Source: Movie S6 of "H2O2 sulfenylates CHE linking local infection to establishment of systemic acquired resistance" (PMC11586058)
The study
The authors infect some leaves, or half-leaves, of Arabidopsis thaliana (Columbia-0 background) with the bacterium Pseudomonas syringae pv. maculicola (Psm) ES4326, with or without the effector AvrRpt2, and study signalling between the infected (local) tissue and uninfected (systemic) tissue, including reactive oxygen species (ROS) such as hydrogen peroxide.

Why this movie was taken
It is part of a set following ROS signalling at whole-plant level. The plant carries GRXS13p:LUC, a luciferase reporter driven by the ROS-responsive promoter of GLUTAREDOXIN 13; brighter grey levels mean more luminescence, an indirect readout of ROS through promoter activity. Here whole leaves were inoculated with virulent Psm ES4326 (OD600 = 0.01), without AvrRpt2; companion movies use half-leaf inoculation or the AvrRpt2 strain. One panel shows a whole plant; the two leaves labelled "Local" are presumably the inoculated ones, the unlabelled leaves the distal ones. The printed clock runs from 0 h to 48 h over 49 frames, so probably one frame per hour. No scale bar is given.

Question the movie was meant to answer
Does reporter signal change after inoculation, and if so when and in which leaves?

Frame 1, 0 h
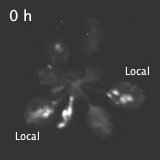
The rosette is a set of leaves joined through petioles and a central stem, whose phloem and xylem can carry signals from an infected leaf to the rest. Virulent Psm lives in the apoplast, the space between mesophyll cells. Work in Arabidopsis shows that cells sensing bacterial patterns make apoplastic ROS through NADPH oxidases such as RBOHD, while effectors from a virulent strain dampen defence. Without AvrRpt2, the plant's RPS2 receptor has no trigger for its strong, rapid response. The movie asks whether inoculated and distal leaves switch on GRXS13p:LUC, and when. Light needs transcription, translation, luciferin, oxygen and ATP, so it lags and only indirectly reports ROS; salicylic acid also induces GRXS13 early (PMC4677692).

At 0 h the reporter is already uneven. Both local leaves glow in patches over part of the blade, perhaps from pressure and wounding during infiltration. The lower distal leaf, which was not infiltrated, also glows across its blade at roughly half their strength, and the centre is similar, so earlier promoter activity or luciferin uptake must contribute too. Such signal is unlikely to reflect bacterial growth yet. The other distal blades are dim, with one upper leaf carrying a small spot. The brightest unlabelled organ, narrow and stalked beside a local leaf, is perhaps an old or damaged leaf with high oxidative stress. Its signal at the start cannot be taken as a systemic response, so later changes must be judged against this baseline.

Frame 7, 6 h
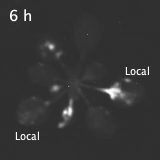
The two inoculated leaves now diverge: one switches the GRXS13 promoter on strongly at its base, while the other stays quiet. Their starting patches lose more than half their signal within about 2 h, but so, over 3 to 4 h, does the uninoculated lower leaf, and the centre and narrow organ lose about a third or more. This shared decay probably shows new luciferin using up luciferase stored before imaging, or recovery from handling, rather than infiltration alone. From about 3 h, one local leaf brightens again where blade meets petiole, most steeply between 5 and 6 h, and the glow tapers down the petiole. This delayed rise suggests new luciferase synthesis, probably from pattern-triggered ROS or salicylic acid, or from slower wound stress at the base. In other work P. syringae oxidises the leaf cytosol in two phases, near 1 and 6 h (PMC10069903), so the timing is plausible. The petiole carries the vascular exit, but its glow shows where the promoter is active, not that a signal has moved out.

Distal leaves show no shared rise. The spotted upper leaf and a small leaf near the centre brighten locally, while the narrow organ remains the brightest unlabelled part. With the local leaves so unequal, infection alone cannot explain the pattern.

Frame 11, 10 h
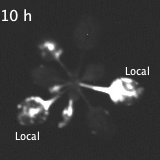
Both inoculated leaves now drive the GRXS13 promoter strongly, so the inequality at 6 h was at least partly a difference in timing. The second local leaf stays quiet through 7 h, lights at its base and along one margin at 8 h, then adds a central patch and scattered foci by 10 h. The first leaf saturates at its base, then fills outward along what is probably the midrib, while its petiole brightens toward the stem. This hourly progression fits cell-to-cell or vascular relay of ROS or salicylic acid cues, but a graded response rising past detection would look similar.

The narrow organ brightens by about a quarter, whereas the second local leaf gains about sevenfold, so a plant-wide rise in luciferin or camera gain could explain only a small part. Infection probably drives the local rise, though without a mock plant, delayed wounding remains possible.

The already spotted upper leaf more than doubles and its petiole glows faintly, and the small leaf near the centre also strengthens; another distal leaf gains two weak spots at 10 h. Most distal blades stay dim, so a general systemic response is not yet evident.

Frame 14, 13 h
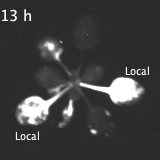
The infected leaves now drive the GRXS13 promoter across most of their blades, probably because more mesophyll cells have sensed bacteria and are making ROS and salicylic acid. In the later-responding leaf, separate foci enlarge and merge each hour. Because they grow in many places at once, cells across the infiltrated blade probably respond in parallel, with local relay possible. In the first leaf the tip and one side margin lag. Saturation hides further increases.

The later leaf's petiole lights progressively from blade to stem, reaching the rosette centre by 13 h, as expected if a mobile cue induces cells along the vascular route.

Distal tissue shows its first shared, though faint, change: several blades and the centre brighten diffusely. This may be early systemic induction, but light scattered from the local leaves or a daily rhythm could contribute. More convincingly, the lower distal leaf's marginal spots strengthen and weak new ones appear, perhaps near hydathodes, where xylem ends. The small leaf near the centre holds its signal to 12 h, then drops by about a third at 13 h, so distal responses remain uneven, while the narrow organ rises by only about a tenth.

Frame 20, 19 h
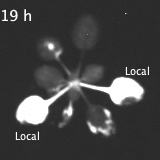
The distal tissue now drives the GRXS13 promoter more clearly, strengthening the case for a systemic response. The rosette centre brightens from 13 h, fastest up to 15 h, where the infected leaves' petioles join, and several distal blades rise gradually and almost evenly, about doubling by 19 h. Scattered local light explains this less well now, because even the far upper blade brightens while the background stays dark; the narrow organ dims by nearly a fifth, arguing against higher gain. A mobile cue through the vasculature probably induces these cells, though a daily rhythm remains possible.

The lower distal leaf responds differently: marginal foci enlarge and partly join along its outer edge while its interior stays dim, suggesting local sensitivity or stress at the margin. The spotted upper leaf loses its patchy halo but keeps its core.

Both infected leaves are almost fully saturated. One marginal sector of the first leaf loses signal around 16 h and stays dim, perhaps from cell collapse or poor luciferin supply, although leaf curling could look similar.

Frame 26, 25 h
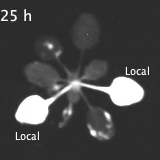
The distal response peaks at 24 h and then falls. The smooth blades rise until 23 h, step up within the hour to 24 h, and lose about a fifth to a quarter by 25 h; the young central leaves rise and fall more sharply still. Companion plants, with or without AvrRpt2, show the same kind of step at 23 to 24 h followed by decline. The last step is therefore probably a daily effect, of the clock, light schedule or handling, laid over the slower rise, and does not mark arrival of an infection signal. The blades flanking the stem also extend outward, probably through daily leaf lowering plus some growth, so brightness comparisons need care.

The infected leaves now drive GRXS13 across their whole visible blades. The dim sector of the first leaf recovers: a focus grows at its outer margin from about 21 h, then the gap closes from the edges until none remains at 25 h. This makes my earlier suggestion of cell collapse unlikely; delayed induction, uneven luciferin supply or leaf curling fit better. Saturation hides whether either leaf is still rising.

Discrete foci mostly weaken: the upper leaf's spots, part of the lower leaf's outer margin and the narrow organ all fade. The later infected petiole also begins to dim, in its half nearer the blade rather than at the stem. One focus beside that petiole instead strengthens to about 22 to 24 h. The foci therefore probably reflect local stress, under different control from the diffuse signal.

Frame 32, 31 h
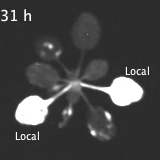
The systemic induction outlasts the strongest activity where the infected petioles meet the stem. The rosette centre dims steadily, by about a third, while the smooth distal blades dip slightly to about 27 h and then hold or recover. The later infected petiole weakens most in its half nearer the blade, although that blade is still saturated, and stays brighter toward the stem. In plants supplied with luciferin, active luciferase usually lasts only hours, so GRXS13 promoter activity has probably fallen in these tissues. The petiole's activity is evidently not set simply by the glowing blade next to it. A general luciferin shortage fits poorly with the recovering blades.

Those blades are brighter than at 6 h, one day earlier, so a simple daily rhythm does not explain their whole rise well, though ageing or prolonged imaging could.

Foci keep their own timing: the one beside the later leaf's petiole now fades, part of the lower leaf's margin fades, and the upper leaf gains a weak patch. Both infected blades stay saturated. Tiny dark specks in the later leaf could be early local cell death, but remain ambiguous.

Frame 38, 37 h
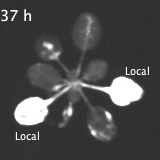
The distal response enters a new phase: the far upper leaf switches on GRXS13 along its vasculature. Its blade stays smooth through 35 h, then the midrib lights at 36 h and sharpens by 37 h, strongest toward the tip, while the petiole brightens too. Cells in or around the vein are probably responding to a vascular cue, or are more sensitive to it. Midrib and petiole rise together within an hour, so the direction of travel is unresolved. The spotted upper leaf gains a patch near its petiole over the same two hours. This synchrony suggests a shared trigger, although daily timing, handling or fresh luciferin could do the same.

The other smooth blades change little beyond a slight lift in background. The focus beside the later infected leaf's petiole re-brightens, while that petiole fades a little more. In the later infected leaf, the dark specks enlarge until about 35–36 h, then partly shrink, which weakens my suggestion of early cell death.

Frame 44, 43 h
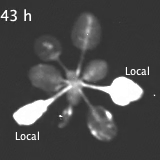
The distal tissue now raises GRXS13 activity a second time, along veins and at the rosette centre. In the far upper leaf, the signal first concentrated toward the tip becomes a broader, nearly continuous midrib that peaks at 40 to 41 h, the surrounding blade brightens, and a focus appears at the petiole base by 42–43 h. In the smooth blades flanking the stem the rise begins at the base: from 38 h the stem-side half of the leaf nearer the first infected leaf doubles along its midrib by 41 h, while its outer half gains less; the opposite leaf follows the same order more weakly. This base-first order fits a cue entering from the stem, although earlier sensitivity of basal cells would look the same. The young central leaves nearly double, and the interior and base of the lower distal leaf also gain signal. Because the centre also rose up to 24 h and then dimmed, a daily rhythm acting on systemic induction again becomes plausible.

The spotted upper leaf, the focus beside the later infected petiole and, slightly, the narrow organ fade instead, which argues against a general luciferin rise and weakens my shared trigger at 37 h.

The later infected blade narrows from 38 h, fastest from 39 to 42 h, losing about a quarter of its visible area, probably by curling or wilting as disease disrupts turgor. It stays saturated, so many cells still supply ATP and oxygen; its dark specks vanish, perhaps folded from view.

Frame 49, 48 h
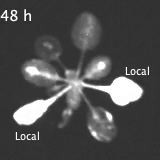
The systemic response now ignites in the two smooth leaves flanking the stem, where cells along the veins switch on GRXS13 far above the earlier diffuse level. Their bases already carried a faint midrib glow. In the leaf nearer the narrowed infected blade, a separate midrib focus appears in the distal half at 44 h, saturates by 46 h, and the stretch between it and the petiole fills by 48 h. Its opposite follows one to two hours later. The faint rise from the base fits a cue entering through the petiole vein, with distal midrib cells then responding most strongly. Local stress, or bacteria carried in the vein, remains possible; vascular movement of P. syringae is reported in other work (PMC8667384). The interior of the lower distal leaf also gains a bright focus near its base by 46 h.

The far upper leaf's midrib fades meanwhile, so vein activation is transient there and staggered between leaves, which argues against luciferin supply or a clock alone. In the last hour, however, the flanking blades, the far blade and the young central leaves all step up together, as at 24 h, and the flanking leaves again extend outward. That final step probably includes a daily light, clock or handling effect.

Infected blades stay saturated and the later one has almost stopped narrowing. Induction is therefore local first, then distal and vein-centred, though without a mock plant its link to infection remains inferred.

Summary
Arabidopsis cells that sense Psm in the leaf apoplast are known to make ROS and salicylic acid; GRXS13 is an early salicylic acid-induced gene that helps limit ROS (PMC4677692), and vascular cues can prime distant leaves. Here the local leaves, and several uninoculated parts, first lose signal over 2 to 4 h, probably as stored luciferase is used up. The infected leaves then switch the promoter on from the blade base, from about 3 h in one and 8 h in the other. Both drive it across most of the blade by 13 h and all visible blade by 25 h, while their petioles light toward the stem. Distal blades rise faintly by 13 h, more clearly by 19 h, peak at 24 h and fall back to a lower diffuse level. A second, vein-centred phase starts in the far upper leaf at 36 h and at the bases of the two leaves flanking the stem at 38 h; bright distal-half foci follow there from 44 h and reach far higher levels by 48 h. The later infected blade narrows from 38 h, probably curling or wilting, yet its cells keep emitting light.

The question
The movie answers it partly. Reporter signal clearly changes: it rises first in both infected leaves (10 h), later and diffusely in distal leaves (19 h, peaking at 24 h), then along distal midribs (37 to 48 h). Timing and place are well shown, although saturation hides local peaks. The cause is less certain. Companion movies help: the diffuse rise peaking at 23 to 24 h occurs in all four plants with either strain, while strong vein-centred distal activation occurs in both plants given virulent Psm and hardly at all in the two given AvrRpt2. That makes ageing, imaging or luciferin alone poor explanations of the second phase, but one plant per treatment and no mock plant leave wounding and plant variation open. Distal leaves also differ: the spotted upper leaf peaks at 13 h and fades, and the narrow organ ends dimmer than it began. The reporter reads promoter activity, so it cannot time ROS itself or separate it from salicylic acid.

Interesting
First, the flanking midribs rise faintly from the base at 38 h, then ignite in the distal half, and the two zones join by 48 h; the virulent half-leaf companion also has distal leaves lighting along their veins, earlier, from about 30 h. A vascular cue acting on more sensitive distal cells could do this, as could bacteria moving in the vein. Confidence is high for the pattern, low for the cause. Mock plants, an H2O2 sensor, plating distal leaves for bacteria and petiole removal at set times would test it.

Second, the lower distal leaf forms marginal foci from 10 h that persist to 48 h, while its interior stays dim until about 38 h and then doubles. The foci may mark hydathodes or stressed margins, with moderate-to-low confidence. Mapping foci onto cleared leaves and plating tissue would test this.

Third, distal tissue steps up at 24 h and again at 48 h, and after the 24 h step it falls within an hour; the companion plants mostly do the same within about an hour of these times. The methods give 12 h light and 12 h dark for growth, so a clock, light or handling effect is likely, with moderate confidence. The rosette centre's trough near 36 h may combine this with two waves of signal. Shifting inoculation time, constant light and clock mutants would separate them.

